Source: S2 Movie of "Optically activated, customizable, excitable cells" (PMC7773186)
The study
The authors engineer cultured human HEK293 cells to be electrically excitable and triggered by light, as a test bed for fluorescent calcium and voltage sensors. Viruses deliver bPAC, an enzyme that makes cAMP in blue light; a cAMP-gated ion channel; the potassium channel Kir2.1; the bacterial voltage-gated sodium channel NavD; and the gap-junction protein connexin-43.

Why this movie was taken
Two cAMP-gated channels were tried, a mutated rat olfactory CNG channel and human HCN2. This movie shows the CNG version (called Kuhl-CKNaCx); a companion movie shows the HCN2 version. The cells should carry the red calcium sensor R-GECO1 (brighter when calcium rises), the sensor used in the related experiments, excited at 561 nm; the caption does not name it. Single greyscale panel, widefield view of a cell layer in a well. A brief blue light pulse (20 ms in the related experiments) is the stimulus; its frame is not stated. 240 frames; frame interval and scale are not given.

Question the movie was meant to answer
How does calcium in these cells vary over time and across the field, and does it change around the blue light stimulus?

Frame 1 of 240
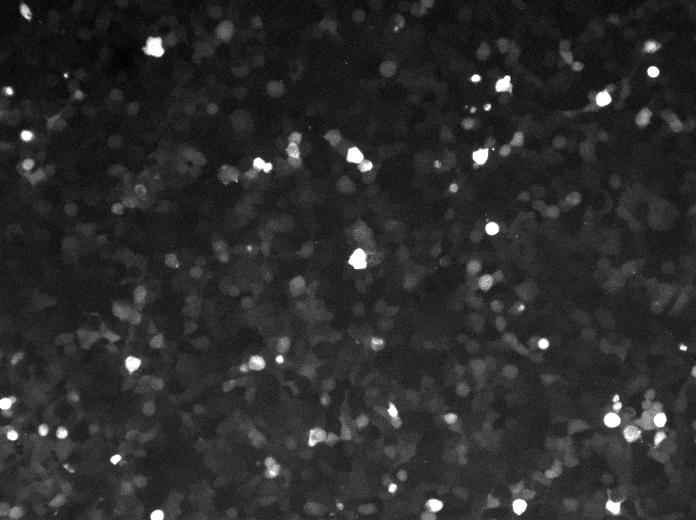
These HEK293 cells have been given the parts of a light-triggered excitable tissue. Kir2.1 should hold the membrane near the potassium potential, which keeps the bacterial sodium channel NavD closed but ready to open. Blue light should make bPAC produce cAMP, which opens the CNG channel. The inward current then depolarises the cell toward NavD's threshold, and connexin-43 junctions can pass that current to neighbours, so the layer may fire together. Olfactory CNG channels also conduct calcium in other work [PMC6176052], so calcium could rise through CNG directly as well as during a spike. cAMP builds up and decays enzymatically, so a response should outlast a brief flash.

At this moment most of the layer appears to be at low calcium: the presumed R-GECO1 signal is dim across the near-continuous sheet of flat cells, with no wavefront across it. Scattered cells, many compact and round, are far brighter, some saturated. They may carry more sensor, be caught in a calcium transient, or be rounded, stressed or dying cells with high calcium; one frame cannot separate these. Most of their neighbours remain dim, but in the cluster in the close-up several touching cells are raised together, including flat ones, so calcium may be shared locally there. Whether the dim sheet is truly quiet or between spontaneous spikes needs later frames.

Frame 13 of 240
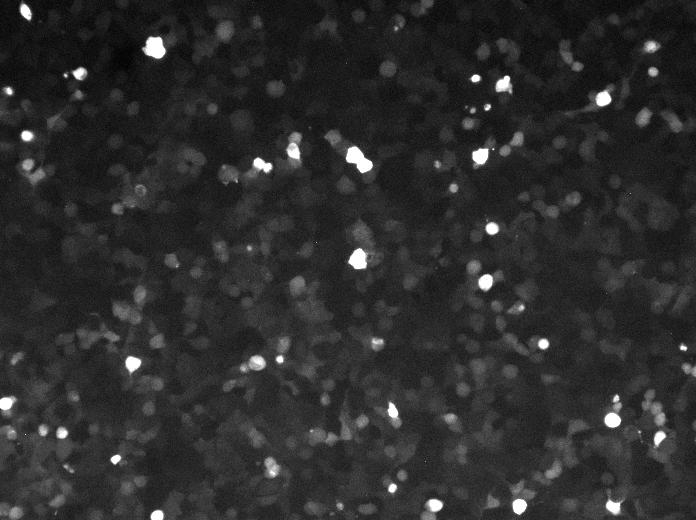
Calcium is changing in single cells and one small group while the sheet as a whole stays quiet. A compact cell in the upper left climbs over several frames and one of a touching pair near the centre is saturated almost from the start; both stay bright, and another, right of centre, rises only toward the end. A cell in the lower middle flares and then dims abruptly. These separate timings argue against a shared trigger such as the blue flash, and no wave crosses the layer. Spontaneous depolarisation, leaky CNG opening or store release could each drive them. Some of the bright cells are therefore in transient states rather than simply rich in sensor.

In the lower-right cluster, several touching cells fade together early on, probably the tail of a calcium rise begun before recording; junctional coupling is possible but not shown. One round member fades to a faint outline, so sensor leaking from a dying cell is another explanation.

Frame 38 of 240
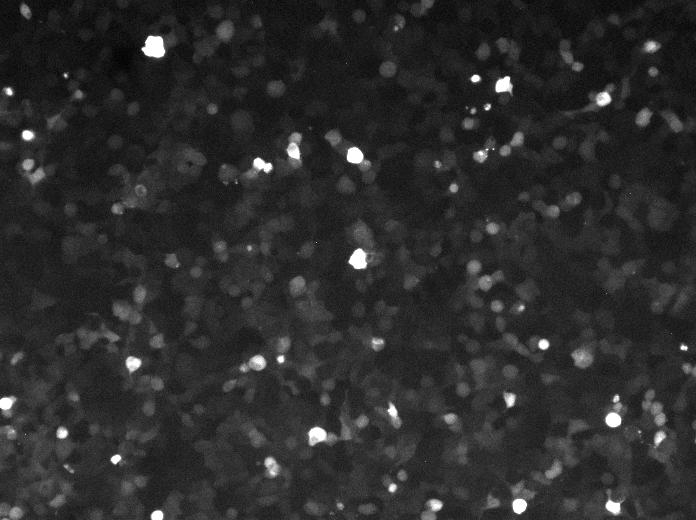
Individual cells are ending long calcium elevations while others begin, and the sheet shows no shared response, so this looks like ongoing spontaneous activity rather than a reaction to blue light. Right of centre, three compact cells hold high, mostly saturated signal, then fall well below it: the uppermost goes first, around frames 20 to 24, and the two below follow within about ten frames. All three keep their position and outline, which favours calcium clearance over lost sensor. Saturation may hide a gradual start to the decline. Probably CNG or store-release flux shut off and pumps caught up, with Kir2.1 helping repolarise. One of the touching pair near the centre also dims from about frame 19, so its elevation was a finite plateau.

Farther right, a broader cell rises and stays raised while a few adjacent cells brighten faintly and briefly; a second small patch does the same below it. Connexin-43 might carry current or messengers this short distance, but it recruits no wave. A lower-centre cell switches on only at the end.

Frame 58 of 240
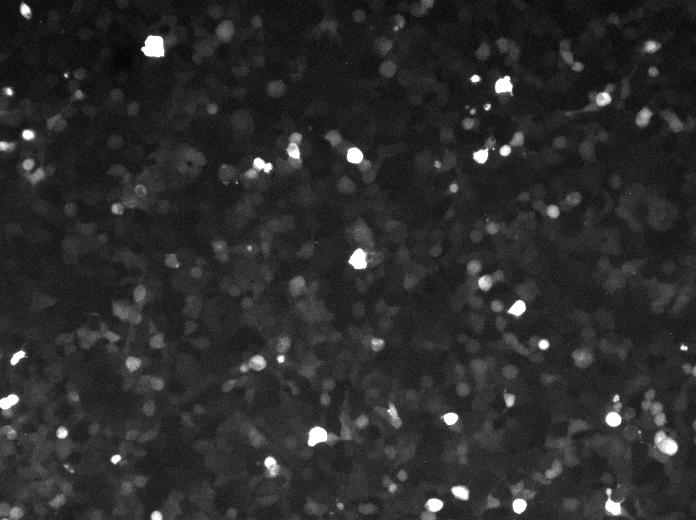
Single cells keep running their own calcium transients, and the right side now shows one past its plateau. A round cell right of centre jumps from dim to saturated within about three frames, holds that level for roughly 17, then begins to fall over the last two frames, still well above where it started. The cell touching it barely changes, so connexin-43 is not visibly passing the rise on. Its intact outline and the start of a recovery weaken my earlier idea that such round cells are dying, at least here.

Just below, another cell rises more slowly: signal in a small spot fills the whole cell body over about seven frames, then stays saturated. This could be calcium spreading from a local entry or release site. Other cells switch on one at a time, including one beside the lower-right cluster at the end, while a broad cell nearby fades gradually.

These differing speeds suggest that CNG or store flux and pump activity vary between cells. The staggered onsets and still-dim sheet give no sign of a shared blue-light response.

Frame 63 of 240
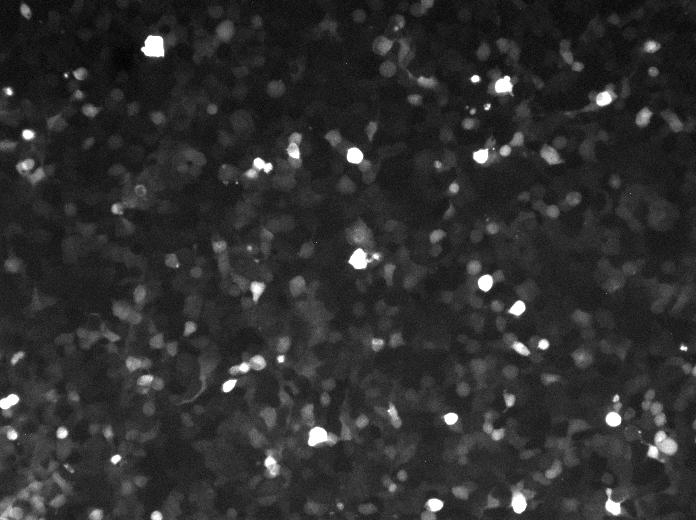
Calcium is now starting to rise in many separate cells at once, the first shared change in this layer and almost certainly the start of the blue-light response. Until frame 60 only individual transients continue: one cell right of centre saturates while a lower-centre cell falls back. At frame 61 the whole field brightens for a single frame by a few per cent, more in brighter cells, and mostly falls back at 62. That fits the blue flash: R-GECO1 is reversibly photoactivated by blue light and relaxes in about a second in other work [PMC3586699]. The companion HCN2 recording shows the same one-frame lift at the same frame.

The calcium rise comes after this lift and looks different. At frame 62 a few cells brighten, and by frame 63 about 60 of some 450 cells are up, including thin cells with long processes that had been nearly invisible and a dense group in the lower-left corner. They are scattered among dim neighbours, with no travelling front, so a common trigger fits better than connexin-43 spread from one source. Probably bPAC is raising cAMP everywhere and cells reach CNG opening, or NavD threshold, at different times.

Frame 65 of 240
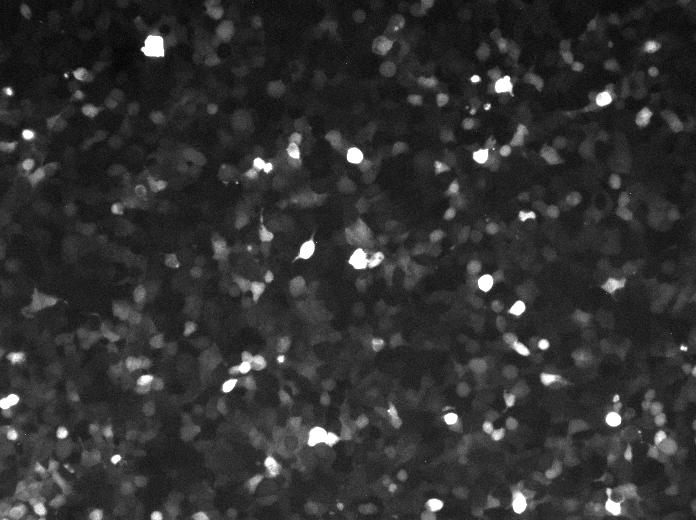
The layer-wide response is spreading to new cells while some early responders are already clearing their calcium, so cells are joining and leaving it on separate schedules. A spindle-shaped cell left of centre goes from dim to saturated between frames 64 and 65. A bilobed cell and two others on the right switch on a frame earlier, and a star-shaped cell at the far left climbs more gradually. Meanwhile the lower-left-centre cell with a long curved process and a compact cell above it lose much of their signal, and each had been up for only a few frames, unlike the long plateaus before.

Such different delays fit cAMP reaching an effective level cell by cell, probably because bPAC and CNG expression vary. The spindle cell's jump suggests a threshold, such as regenerative store release or NavD firing, though R-GECO1 reports calcium, not voltage. Cells touching two saturated cells also brighten, so connexin-43 may help locally, but many recruits are isolated and no front forms.

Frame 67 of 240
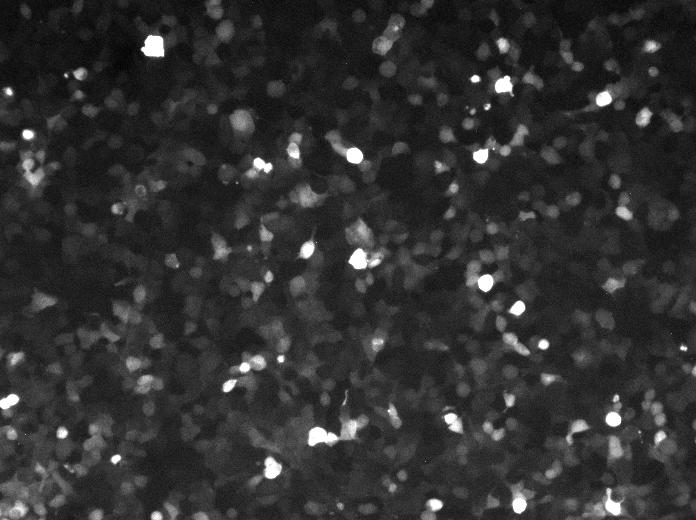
Calcium clearance is now catching up with the response in the early cells while late cells are still being recruited, so the layer-wide event, peaking at about frames 66 to 67, is a staggered set of brief single-cell transients. The spindle-shaped cell left of centre holds saturation and is only beginning to shrink from its edges at frame 67. The bilobed cell on the right and a tapered cell below it decline in steps. Meanwhile a large round cell in the upper left brightens gradually, and a process-bearing cell beside the bright lower-centre pair fills with calcium. A lower-right cell peaks at frame 66 and is already dimmer one frame later.

This sequence of quick rises and slower falls suggests short entry or store release followed by pumping. Whether cAMP has fallen, or CNG or release channels have shut while it stays high, cannot be told here.

Some recruits touch saturated cells, but those cells were already bright beforehand, which weakens my suggestion of connexin-43 help; late recruits are again scattered, without a front. The brightest plateau cells remain saturated, which would hide any further rise.

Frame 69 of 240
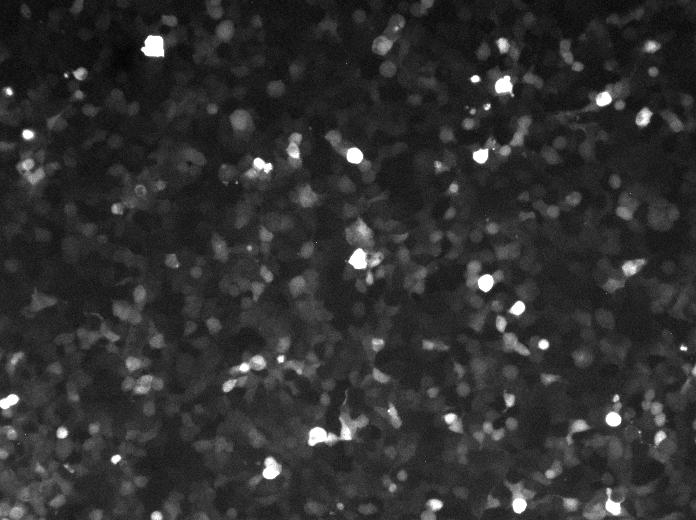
The layer-wide calcium response is past its peak: early responders are falling toward rest, while a smaller set of late cells is still switching on. The spindle-shaped cell left of centre loses about half its signal by frame 68 and nearly matches its neighbours by frame 69. The bilobed cell on the right, an elongated cell at lower right and the dense lower-left group also dim. Probably entry or release has stopped in these cells and pumps are clearing calcium.

New rises at frame 68 include a crescent-shaped cell and a short rod-shaped cell below centre; a branched cell beside the lower-left-centre pair follows at frame 69. Delays of several frames fit persistent cAMP, though late store release or unrelated spontaneous transients would look similar.

On the right, one cell brightens as the cell it touches fades. That is a candidate for connexin-43 handoff, but independent delays could produce the same order, and the rise recruits no chain of cells.

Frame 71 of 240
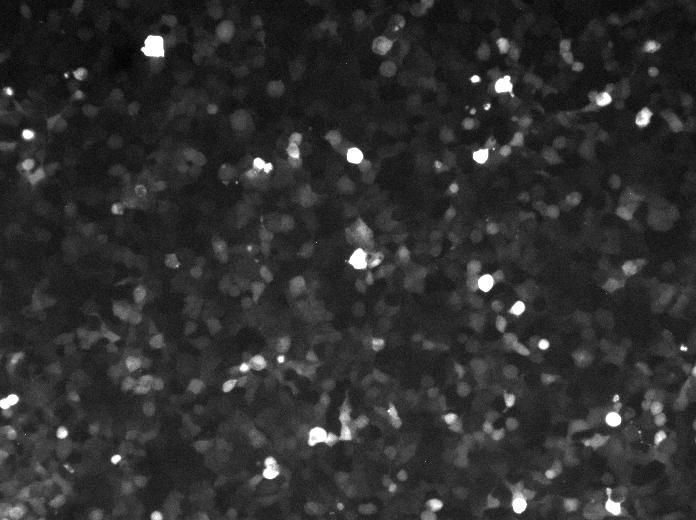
Calcium clearance now dominates the layer: the recruited cells are returning toward rest, while only a few late cells still switch on. The crescent-shaped and rod-shaped cells below centre, which rose at frame 68, have already lost most of their signal, and so has the branched cell beside the lower-left-centre pair. The large round cell in the upper left and the star-shaped cell at the far left fade too. Late recruits therefore clear about as briefly as early ones, so entry or store release probably ends within each cell rather than at one shared moment, as a layer-wide fall in cAMP might produce.

At lower right, a tapered cell rises from near background over two frames just as the bent cell next to it dims. Connexin-43 handoff or its own delay could explain this, and nothing spreads onward. An elongated cell at the right edge also brightens.

The saturated plateau cells persist, so their long elevations still look separate from the brief response.

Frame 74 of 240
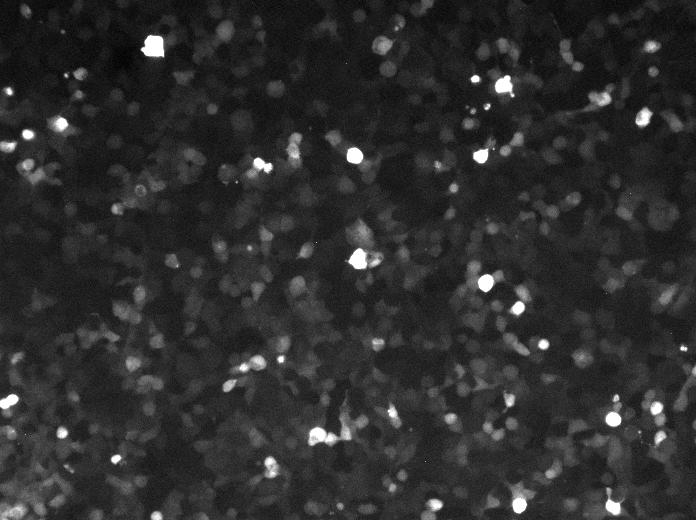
The layer is settling after its shared response, with clearance outrunning a continuing trickle of new rises. About a third of the layer-wide increase still remains at frame 74. On the right, the tapered cell that rose by frame 71 has faded, as have two broader cells above it, and a lower-left-centre cell loses its saturation. In the upper right, the cell body with a long process dims by about frame 72 while the process stays visible.

Near the far-left edge, a cell climbs from near background to almost saturated over three frames, and a second cell at the edge brightens by frame 73. They flank a plateau cell that was bright long before, so connexin-43 handoff from it is not convincing. A round cell at lower right and a teardrop-shaped cell left of centre also rise.

These rises could be delayed cAMP-driven CNG entry or resumed spontaneous activity. They are scattered like the activity before the response, but changes across the layer are still more frequent than then, so lingering cAMP in some cells remains possible.

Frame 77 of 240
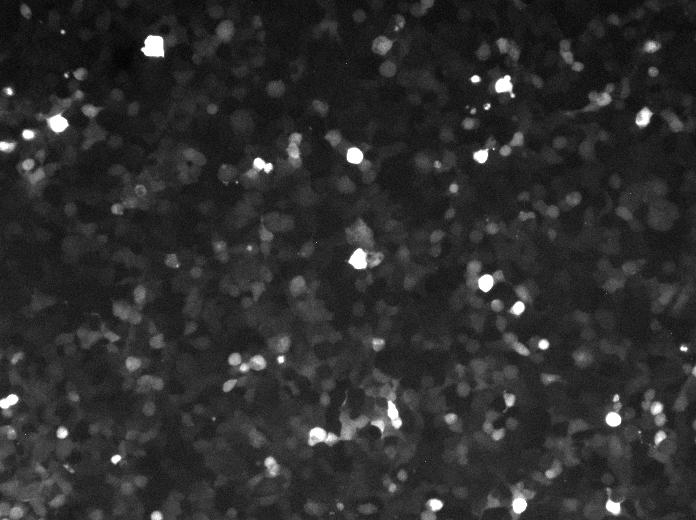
Calcium now appears to spread locally from single active cells to their neighbours, while the rest of the layer continues to settle. Below centre, an elongated cell starts from a bright spot at frame 74 and is saturated by frame 75. Its immediate surroundings stay mostly dim through frame 76, then at frame 77 several thin cells above and beside it light up together, including a curved one wrapped around a dark rounded neighbour. In the far upper left, a brightening compact cell is followed by a flat cell above it at frame 75 and others to its right over the next two frames.

A lag followed by grouped neighbours is the best case so far for cell-to-cell signalling, through connexin-43 carrying current or messengers, or through released ATP, which triggers store release in HEK cells in other work. Shared delayed cAMP remains possible.

Isolated round cells also rise at lower left of centre and right of centre, while the teardrop-shaped cell fades, so independent transients continue.

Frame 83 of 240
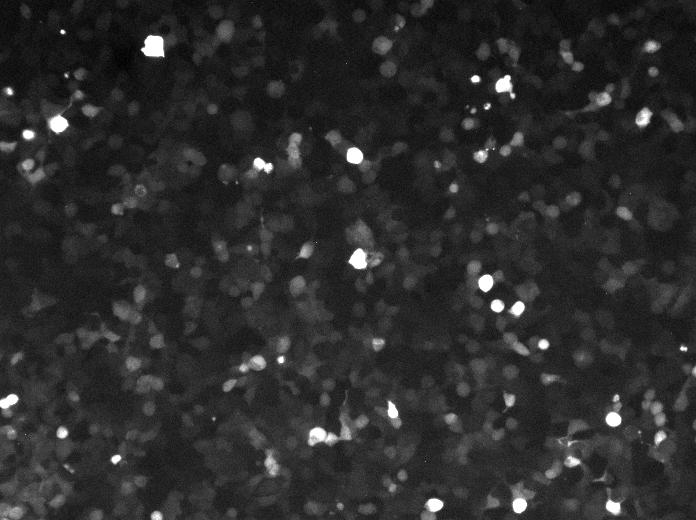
Local calcium spread now appears brief and self-limiting. The thin neighbours that lit up together below centre clear most of their signal by about frame 80, while the elongated cell that preceded them remains saturated. Steady calcium leakage through connexin-43 from that cell would probably have kept them raised, so a short pulse of messenger, current or released ATP fits better. The curved, process-bearing cell beside the bright pair clears more slowly.

A similar sequence begins at lower right: one cell brightens over frames 81 to 82, then at frame 83 a thin branched cell and others nearby join it. This second lead-then-group pattern strengthens the case for local signalling, although shared timing by chance remains possible.

Elsewhere, independent transients continue. Right of centre, a round cell between two saturated ones climbs steadily to saturation over about four frames. Its neighbours were bright long before, so they are unlikely to have triggered it. Farther up, a compact cell falls from saturation to a granular, dim state, and a teardrop-shaped cell near the centre brightens by frame 83.

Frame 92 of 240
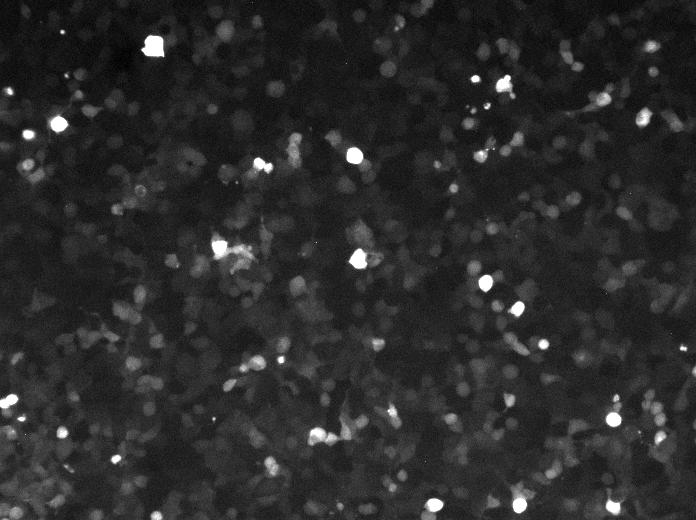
Calcium now spreads through a local patch at lower right and then clears. From the thin branched cell and its neighbours, the rise recruits a patch of adjoining cells by frame 85. Cells on its right side brighten further at frame 86 as some on the left begin to dim, and nearly all are back near rest by frame 91. This staggered recruitment strengthens the case for local signalling through connexin-43 or released ATP. The patch's limited reach suggests the messenger is diluted or not regenerated far enough, though patchy expression could also set its edge.

A third lead-then-group event begins left of centre: one cell saturates by frame 89, and thin cells beside it light up over frames 91 and 92 while it stays bright.

Right of centre, the middle round cell falls from saturation after frame 89 while both close neighbours stay saturated, so plateaus still end cell by cell. The elongated cell below centre, which led the first group, is finally clearing too, long after its followers. Their calcium therefore did not simply track its own.

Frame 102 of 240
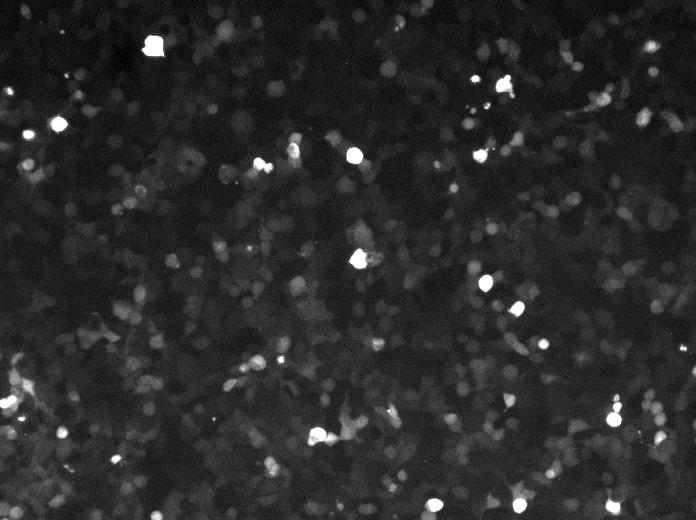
Local calcium spread now moves outward from its leader, each recruit clearing in turn, while the layer as a whole stays unsynchronised. Left of centre, as the thin cells next to the leader dim over frames 93 to 95, cells farther off light up: a small round cell above and a thin cell and a tapered cell below. All are faint again by about frame 97. The leader stays saturated through frame 97, then falls sharply by frame 99 and nears its neighbours' level by frame 102. As below centre, followers clear first, so they probably received a brief pulse of messenger, and each cell then cleared its own calcium. The near-to-far order over several frames suits diffusing ATP, or IP3 passing through connexin-43, better than steady leakage from the leader.

At the lower left edge, a new patch starts by frame 100 in a thin branched cell, and by frame 102 it includes adjoining cells and a long process. The saturated pair it touches was already bright throughout this interval, so no fresh leader is visible; the trigger could lie outside the field, or saturation could hide a further rise in the pair.

Elsewhere, single cells brighten in the upper centre and upper right, without a common onset. That fits spontaneous activity better than another light response.

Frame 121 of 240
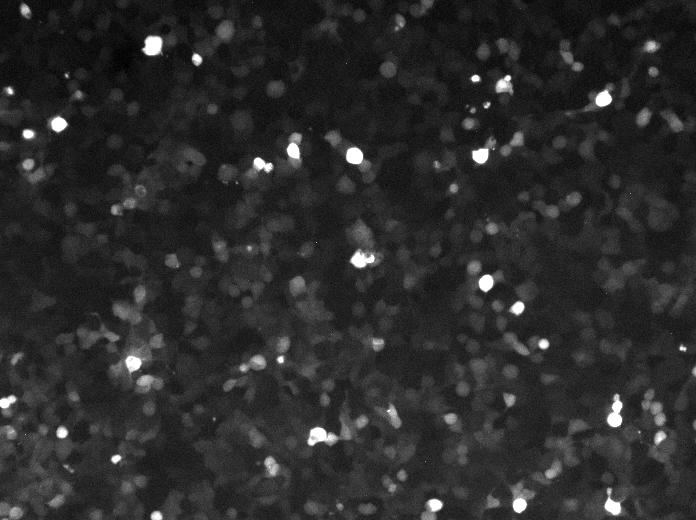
Another lead-then-group calcium event is starting at lower left, just as what looks like a second blue flash reaches the layer. At frame 121, 60 frames after the first, the whole field again brightens for one frame by a few per cent, more in brighter cells; the companion HCN2 recording shows the same lift at the same frame. The local event is not its product: the new leader, a compact cell lower left of centre, rises from frame 117 and saturates by 120, when a flat cell beside it is already lit. At 121 the cell below it and more flat cells join. That arrangement around one source favours a messenger spreading outward, either released ATP or IP3 through connexin-43, over chance timing. The flash and a widefield halo could add to the faintest glow, but not to the distinct cell below.

The patch at the left edge has completed its pulse. The branched cell and its process lose most of their signal by frame 105, a small cell beside them brightens by 108, and the patch is nearly at rest by 115. The saturated pair it touches outlasts it, so sustained elevation there does not keep neighbours raised.

The process-bearing cell at upper right saturates by about frame 108 and stays high without recruiting neighbours, so a strong rise alone is not enough to start spread.

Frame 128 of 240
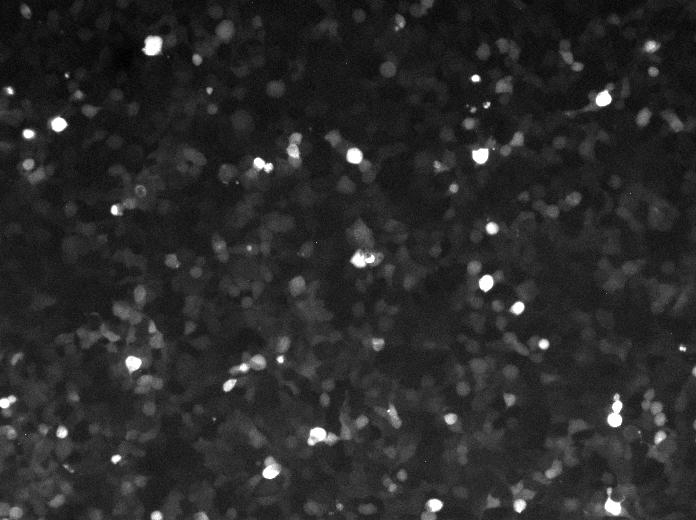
The second flash is followed by no layer-wide calcium response: the field is back to its earlier level by frame 122, and only scattered cells and one local patch rise afterwards. About 7% of the cells outside that patch brighten in the following frames, near the usual background, against almost half after the first flash. This also shows that the sensor's own reaction to light lasts only one frame, so it cannot explain the earlier response. Why the layer fails is a guess: CNG may be desensitised, stores depleted, or cAMP removed faster.

The patch is the one at lower left, where calcium spreads outward around the saturated leader and each recruit clears in turn. The cell below it and the flat cells around it are up first. Thin branched cells above and to its right follow by frame 123, and a tapered cell farther up and to the right peaks at frame 127, when earlier recruits are dimming. If frames last 2 s, as in the companion recording, this is too slow for direct electrical coupling; it suits ATP release or IP3 passing through connexin-43. The leader stays saturated, so again followers do not track its level.

A thin curved cell between this patch and a row to its right flashes at frame 125, and an elongated cell in that row climbs from the same frame, so a relay is only a guess. Elsewhere, single cells switch on and plateaus end with no shared timing.

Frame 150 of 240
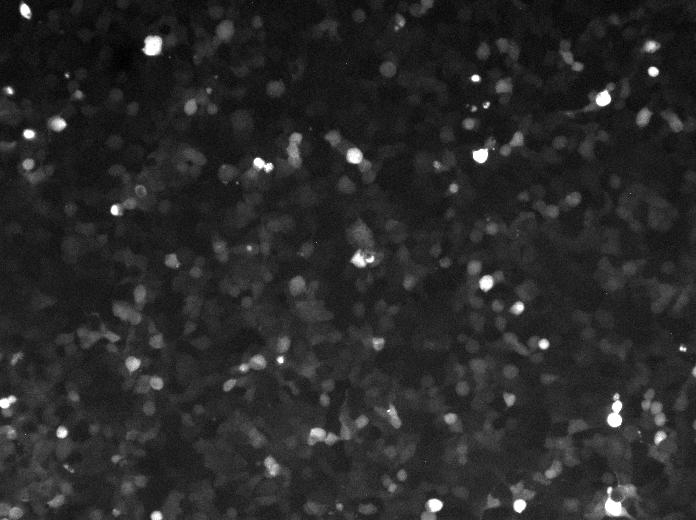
Clearance outweighs recruitment over this interval, and the layer drifts toward fewer active cells, still without a shared response to the second flash. The lower-left leader stays nearly saturated to about frame 139 and then fades only gradually, still clearly raised at 150, long after its followers had dimmed, so its plateau outlasts the pulse it led. Elsewhere plateaus end separately: a lower-centre cell fades by frame 132, while a round cell right of centre and the bright pair below centre drop between frames 135 and 139. Pumps probably catch up once each cell's own entry or store release stops.

In the upper left, a compact cell jumps from near background to saturation in one frame, at 129. A flat cell above it lights by frame 132 and others to its right over 134 to 136, while the leader itself falls from about 136; all are near rest by 139. A leader can therefore clear with its followers, so a long plateau is not needed to start local spread.

At frame 150, thin cells brighten around the long-saturated cell at the lower right edge, probably another local messenger pulse, though saturation hides most of any fresh rise in that cell.

